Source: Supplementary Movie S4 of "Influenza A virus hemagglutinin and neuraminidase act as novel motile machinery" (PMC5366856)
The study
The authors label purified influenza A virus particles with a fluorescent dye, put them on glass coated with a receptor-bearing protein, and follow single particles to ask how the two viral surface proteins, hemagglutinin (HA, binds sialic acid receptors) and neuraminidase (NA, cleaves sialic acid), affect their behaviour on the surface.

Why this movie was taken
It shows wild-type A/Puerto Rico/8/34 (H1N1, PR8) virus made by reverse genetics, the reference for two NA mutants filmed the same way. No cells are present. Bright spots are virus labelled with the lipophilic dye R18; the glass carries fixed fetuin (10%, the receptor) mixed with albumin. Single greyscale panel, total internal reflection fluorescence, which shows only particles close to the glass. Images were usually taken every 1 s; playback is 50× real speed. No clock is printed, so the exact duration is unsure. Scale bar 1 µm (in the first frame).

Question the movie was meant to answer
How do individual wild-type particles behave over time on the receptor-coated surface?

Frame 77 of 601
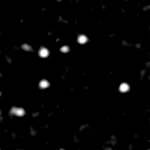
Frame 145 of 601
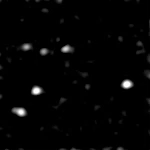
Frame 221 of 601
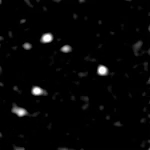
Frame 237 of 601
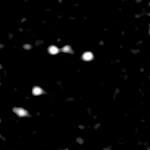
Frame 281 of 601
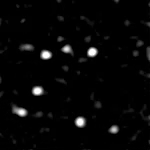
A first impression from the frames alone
In-place blinking belongs to a parked phase that ends in departure. Two virions seem to follow similar programmes at different times. The left one stays at one site, blinks repeatedly from about frame 61 to 153, then becomes mobile and is bright in almost all later sampled frames. If linked across its jumps, the virion first seen near frame 11 travels mostly without dimming, parks at 347-349, and blinks in place (387, 441, 471, 477, 493, 523, 529, 555). It then walks away undimmed by 577. Most recorded dips come in the second half of that stay. No dim residue remains at the vacated site in 577 or 583, which argues against a visitor over a fixed dim particle. Inference: blinking may be a late stage of a parked virion losing HA bonds, perhaps as NA depletes its receptors. Against a strict rule, other virions dim briefly and recover, and many jumps have no preceding dip.

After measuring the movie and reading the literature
Two parked flu particles blink without predicting departure
Two flu virus particles really do dim and recover many times while sitting in one place, but 26 of 35 stays that ended in departure had no dimming, and particles that had dimmed left no sooner than others of the same age, so blinking is not shown to be a stage before leaving.

The first reader saw two virus particles blink while parked and then leave, and suggested that blinking is a late stage in losing grip. The tests that would settle the cause (unclipped intensity, polarisation or two-depth TIRF, zanamivir added mid-stay, two colours) cannot be run on these files. The test that could be run, whether a dip raises the chance of leaving, came out against the idea.

The blinking is real in both named particles. The left virion is dim in 27 of 93 sampled frames, in spells of up to eight samples, and recovers fully. The topmost virion arrives at 347-349, dips 11 times in 114 samples and leaves undimmed by 577. The left site is empty afterwards, against a bright visitor over a fixed dim particle. Neighbours stay steady through most dips, though frames 31 and 47 include global dimming.

The programme is not supported. Top-stay dips split four to seven between halves (KS p = 0.41); the left virion's stop at 151, before it crawls off. Of 35 departing stays, 26 had no dip. Seven departures followed an earlier dip, against 7.0 expected from stays of the same age; S2 gives 7 against 6.0 and S5 4 against 2.8. With 18 events, a modest effect cannot be excluded.

Some measurements favour the reader. All seven dip-bearing stays in this movie ended in departure, and the four stays still present at the end had none; per sample, S2 shows the same contrast. But dip-bearing stays are long, so they have more time to show a dip, and per stay the contrast is not significant. S2 dips lean late (27 against 12-13), but S5 dips lean early (4 against 19).

Dimming also occurs without travel. In R103K one particle nearly disappears for 573-589 and returns in place at 591. Under zanamivir 4 of 8 stays dip, shallowly, and none leaves. A dip is therefore not sufficient for departure.

What causes the dimming is untested. I favour a tethered particle changing height or orientation in the TIRF field, at about 50%; dye behaviour and fast excursions remain open. Two particles supply 38 of 49 dip frames, so nothing here describes wild-type virions in general.

The source paper already proposes loosening before movement (Fig 5) and reads brightness fluctuation on erythrocytes as three-dimensional movement. All five figures and the supplement text were checked; Fig 3 plots displacement only. What is left as new is small: long reversible dim spells in a few parked particles on glass.

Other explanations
1. Late loosening as NA depletes receptors (the reader's idea), ~6%. For: every dip-bearing wild-type stay in the main movie ended in departure (7 of 7) and 0 of 4 stays lasting to the end had a dip (47 of 823 against 0 of 578 samples); S2 is similar per sample (40 of 2481 against 1 of 796); S2 dips lean late (27 against 12-13). Against: per stay this is not significant (Fisher p 1.00 in both); age-matched departures after a dip are 7 against 7.0 expected (main), 7 against 6.0 (S2), 4 against 2.8 (S5); waits from last dip to departure are 4-32 samples in the main movie and up to 64 in S2; S5 dips lean early (19 against 4). Power is low: 18 events in all. 
2. Different particles alternating over one site, ~8%. For: the S6 spot nearly vanishes; the left virion brightens at 109 just after the first top particle vanishes at 105-107 (one coincidence). Against: no residue at the left site; precise return of position. 
3. R18 photophysics (collective quenching or dark states), ~15%. For: particle-specific and persists with NA blocked. Against: many dyes per virion (presumed) should average independent blinking. 
4. Fast excursions within an exposure, ~12%. For: light shared between sites at 347. Against: spells of 8 samples; no extra light in the 6.5-13 px annulus. 
5. Lamp, focus or processing, ~9%. For: global dimming at 31 and 47; dark hole in an S6 blob. Against: neighbour (34,90) has no dip in 252 samples.

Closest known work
Nearest: PMC5366856 (opened), the source itself: loosening model and fluctuating brightness on erythrocytes; in-place blinking on glass and its timing are not reported in what was read. 
PMC10214370 (opened by passages): mobile and immobile influenza on receptor gradients; intensity fluctuations treated as localisation error, wiggling of bound virus considered; no blink-to-departure analysis seen. 
PMC6107293 (opened by passages): NA-driven rolling and self-elution after receptor loss; no single-particle blinking seen. 
PMC5752937 (opened by passages): influenza C motility, same group, SRICM imaging; no dimming phase found. 
PMC6516830 (abstract opening only): HA/NA asymmetry. 
Left as new: only the description of long, reversible dim spells in a few parked particles on receptor-coated glass. SV40 tumbling and rocking is cited in the source; that paper was not opened.

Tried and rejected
Residual particle under a visitor. Rising dip rate in the top stay (not significant at four thresholds). Dips concentrated just before departure (3 of 175; S2 6 of 300-455 late against 2 early; S5 4 against 4). Departure hazard raised after a dip, age-matched: z -0.02 main, 0.72 S5, 0.42 S2, -0.62 S6; untestable in S3. Dip rate ranked by NA activity (WT 3.3%, R278K 0.9%, zanamivir 0.2%): without the two blinkers WT is 11 of 1287, about 0.9%. In S6, 15 low samples (85-117) were noise linked before arrival and were discarded.

